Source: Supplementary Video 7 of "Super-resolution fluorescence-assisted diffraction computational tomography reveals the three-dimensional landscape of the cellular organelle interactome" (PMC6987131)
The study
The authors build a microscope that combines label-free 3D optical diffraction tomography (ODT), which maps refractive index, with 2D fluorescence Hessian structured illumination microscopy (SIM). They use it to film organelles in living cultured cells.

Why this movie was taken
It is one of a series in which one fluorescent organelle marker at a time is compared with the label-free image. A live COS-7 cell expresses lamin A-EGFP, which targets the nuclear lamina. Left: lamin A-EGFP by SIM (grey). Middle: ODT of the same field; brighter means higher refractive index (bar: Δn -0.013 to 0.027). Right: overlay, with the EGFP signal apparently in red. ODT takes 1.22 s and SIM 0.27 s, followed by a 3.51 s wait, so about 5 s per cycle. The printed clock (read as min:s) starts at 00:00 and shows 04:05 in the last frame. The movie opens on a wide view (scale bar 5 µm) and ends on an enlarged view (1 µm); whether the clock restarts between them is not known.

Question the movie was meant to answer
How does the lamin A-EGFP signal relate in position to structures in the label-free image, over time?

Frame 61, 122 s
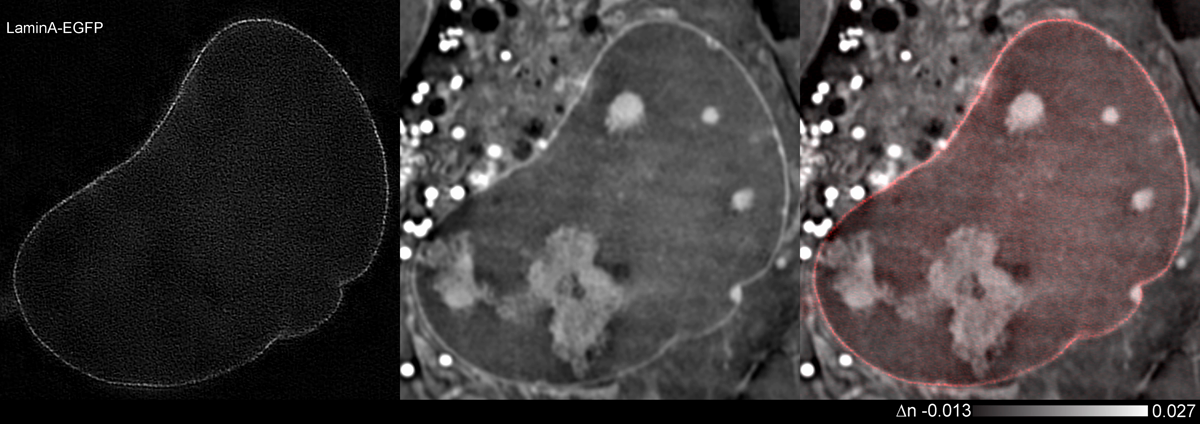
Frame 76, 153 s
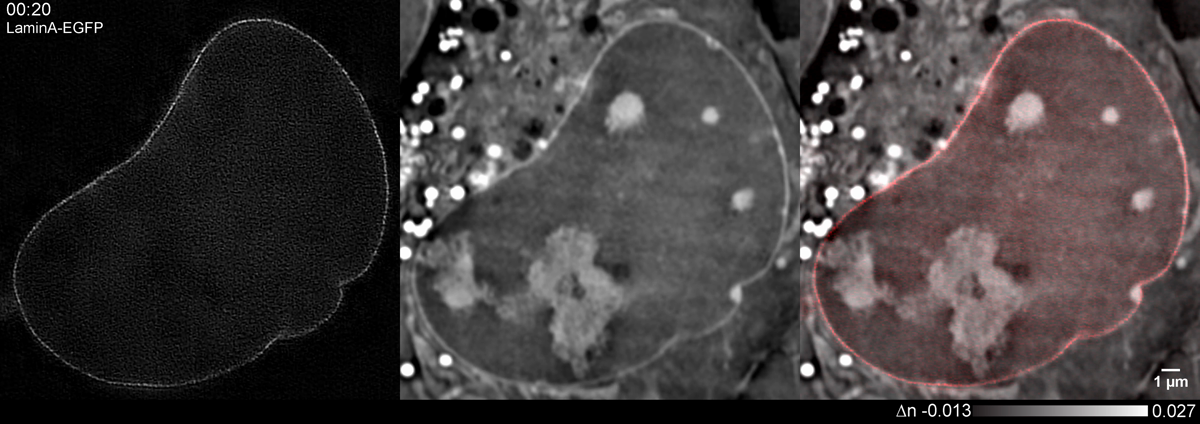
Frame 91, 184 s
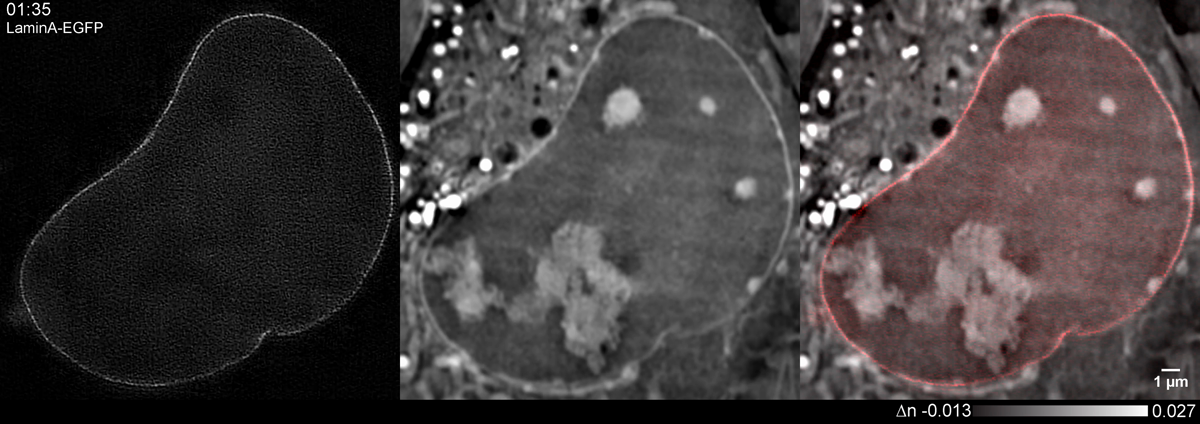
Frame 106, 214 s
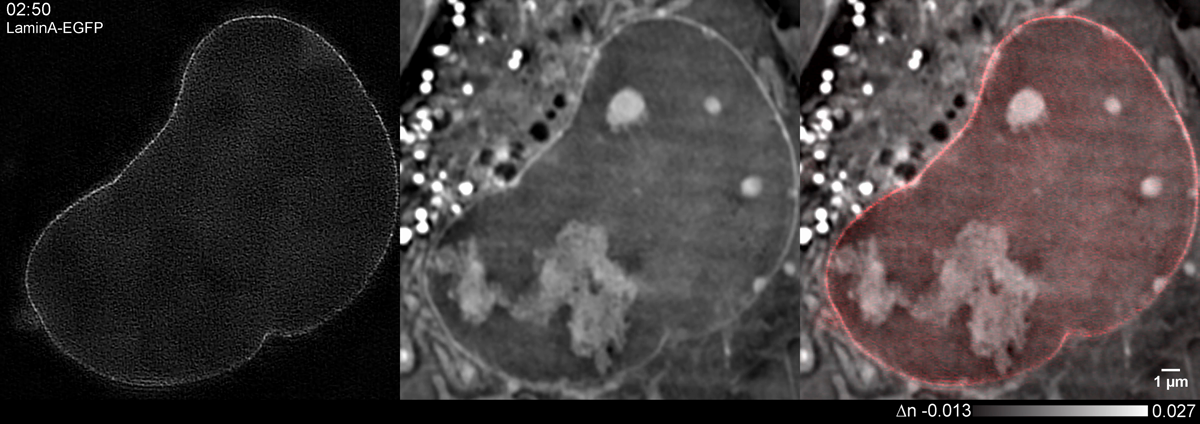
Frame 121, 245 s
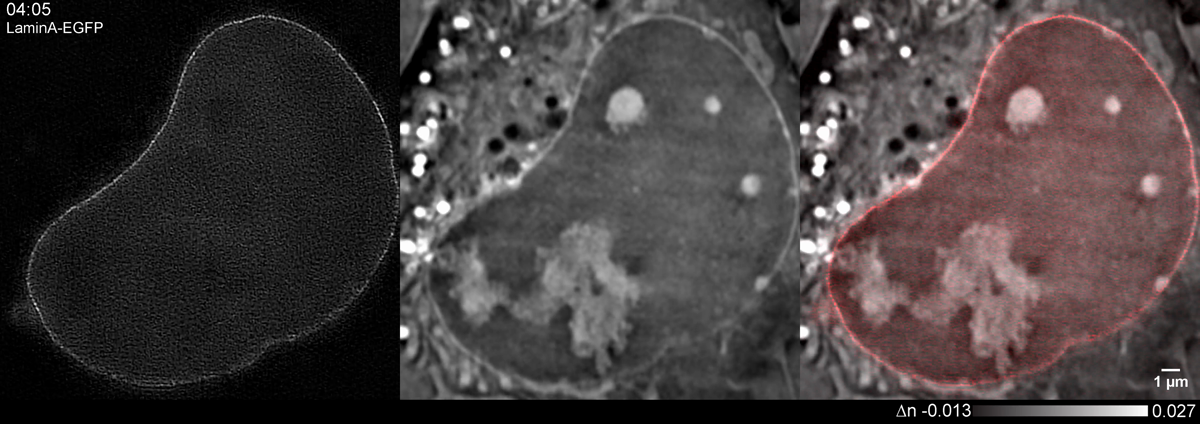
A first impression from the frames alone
Low-index vacuoles gather and linger at the nuclear envelope. Seen: a round body about 1 µm wide, with refractive index clearly below the surrounding cytoplasm, lies near the concave envelope from 00:35. From about 02:20 two or three such bodies line up there, and some remain until 04:05 while nearby probable lipid droplets rearrange. No EGFP rim surrounds them. Inference: these are fluid-filled compartments (swollen late endosomes or lysosomes, macropinosomes, or an uncharacterised vacuole class) that may dock on the nuclear envelope. Lasting contact between dilute vacuoles and the nucleus is not explained by the lamin question and could be a real organelle contact. Whether it is the same vacuole throughout is not certain.

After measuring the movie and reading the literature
Dark vacuoles linger beside the nuclear envelope
In one monkey cell, a few small watery vacuoles sit beside the nuclear envelope for up to about three minutes, which is what the same paper already reports and times for its "dark-vacuole bodies".

The two tests that docking needs came out against it. In this one cell, dark vacuoles are not significantly enriched beside the envelope (29.8% of detections within 0.5 µm against 19.8% for random placement, 30 tracks, p = 0.12; larger bodies 39.7% against 20.5%, 10 tracks, p = 0.10), and they do not move less there (0.31 against 0.37 µm in 30 s, 10 and 16 tracks, p = 0.46). A z-stack, which could settle whether they truly touch, is not available, nor is an ER or tether label. With so few tracks a weak tether is not excluded.

What is seen is sound. Round bodies much more dilute than the cytoplasm lie along the concave side of the nucleus. The largest, 1.0 µm wide with a core near black, is there from the first time point and stays within 0.5 µm for about 205 s apart from one excursion, at a median gap of 0.30 µm. Of 10 larger tracked fragments, 7 come within 0.5 µm at some time. Nineteen stays were recorded, median 45 s, 8 of them at least 60 s; a band 1-1.6 µm away gave 20 stays, median 35 s, 4 of at least 60 s. Several bodies line up from about 02:20. The enlarged half of the movie replays the wide half, so all this is one recording of 4 min 05 s.

The source paper already describes this. It names dark-vacuole bodies, says most emerge near the nuclear membrane and that they frequently interact with it, and plots contact times for sparse and crowded regions, with a second peak near 105 s and tails beyond 300 s. Its example, Video 25, shows one such body beside the envelope in 50 of 50 frames, at a gap of 0.29 µm by my measurement. It also asks what they are: many carry EEA1, FYVE or Rab5, about a third Rab7 or LAMP1. In its LysoView movie, 115 of 119 dark detections from one cell lack lysosome-level signal, so acidic lysosomes are unlikely for most. The bodies in the lamin cell are unlabelled; their identity is inferred. This cell is Fig. 3e, where they are visible but unmarked.

The nearest other paper I opened describes endosomes docked on the envelope with at least threefold slowing. I see no such slowing here.

Verdict: vacuoles lingering near the envelope, confirmed in one cell; docking untested molecularly and not supported by position or motion; the biology is the source paper's own, and nothing new is left.

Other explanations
(1) Passive crowding or chance in the concave perinuclear pocket, no tether: about 75% for what keeps them there. For: enrichment p = 0.09-0.15, displacement p = 0.46 and 0.59, similar median dwell away from the envelope. Against: 8 against 4 episodes of at least 60 s, and one body at the envelope for about 205 s.

(2) Acidic late endosomes or lysosomes: unlikely for most, about 10%. In the LysoView movie (one other cell, 8 frames), 115 of 119 dark detections had a LysoView signal below the lower quartile of grey lysosome-like bodies (median 2.5 against 53). Some detections may be dark gaps between bright organelles, and counts repeat across frames. Rab7 or LAMP1 is on 31-35% of DBs.

(3) Macropinosomes: possible for a few. The paper ties large peripheral vacuoles to them and says most normal-sized ones arise near the nucleus (Video 17).

(4) Dark ringing beside bright droplets: true for some small spots, not for the 1 µm bodies with full dark cores that move independently.

(5) Bodies above or below the nucleus: not testable without the z-stack. Envelope and bodies are sharp in the same plane, but core darkness varies, suggesting z motion.

(6) Replay of the recording: real, affects duration only.

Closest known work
PMC6987131 (source paper, opened): same bodies, same envelope contact, timed. It does not single out Video 7. Nothing biological is left as new.

PMC4579783 (opened at keyword passages): nuclear envelope-associated endosomes, early-endosome derived, docked and at least threefold slower than cytoplasmic ones. Same: endosomal bodies lingering at the envelope of mammalian cells. Differs: identified by toxin cargo, and clearly slowed, which I do not find here.

PMC4930482 (abstract only): ER-based RNF26 retains a perinuclear vesicle cloud; not about vacuoles at the envelope.

PMC7610967 (abstract only): yeast nucleus-vacuole junctions, a tethered contact in another organism.

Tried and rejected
Enrichment at the envelope: suggested by pooled detections, not upheld at track level. Slowing at the envelope: not found. Longer observation through the zoom: rejected, it is a replay. Acidic lysosome identity: rejected for most dark bodies in the LysoView cell. First distance measurement: wrong envelope offset, redone. Five literature searches gave only the source paper as a direct match. Not possible here: z-stack distances, ER or tether labels, more lamin-labelled cells.

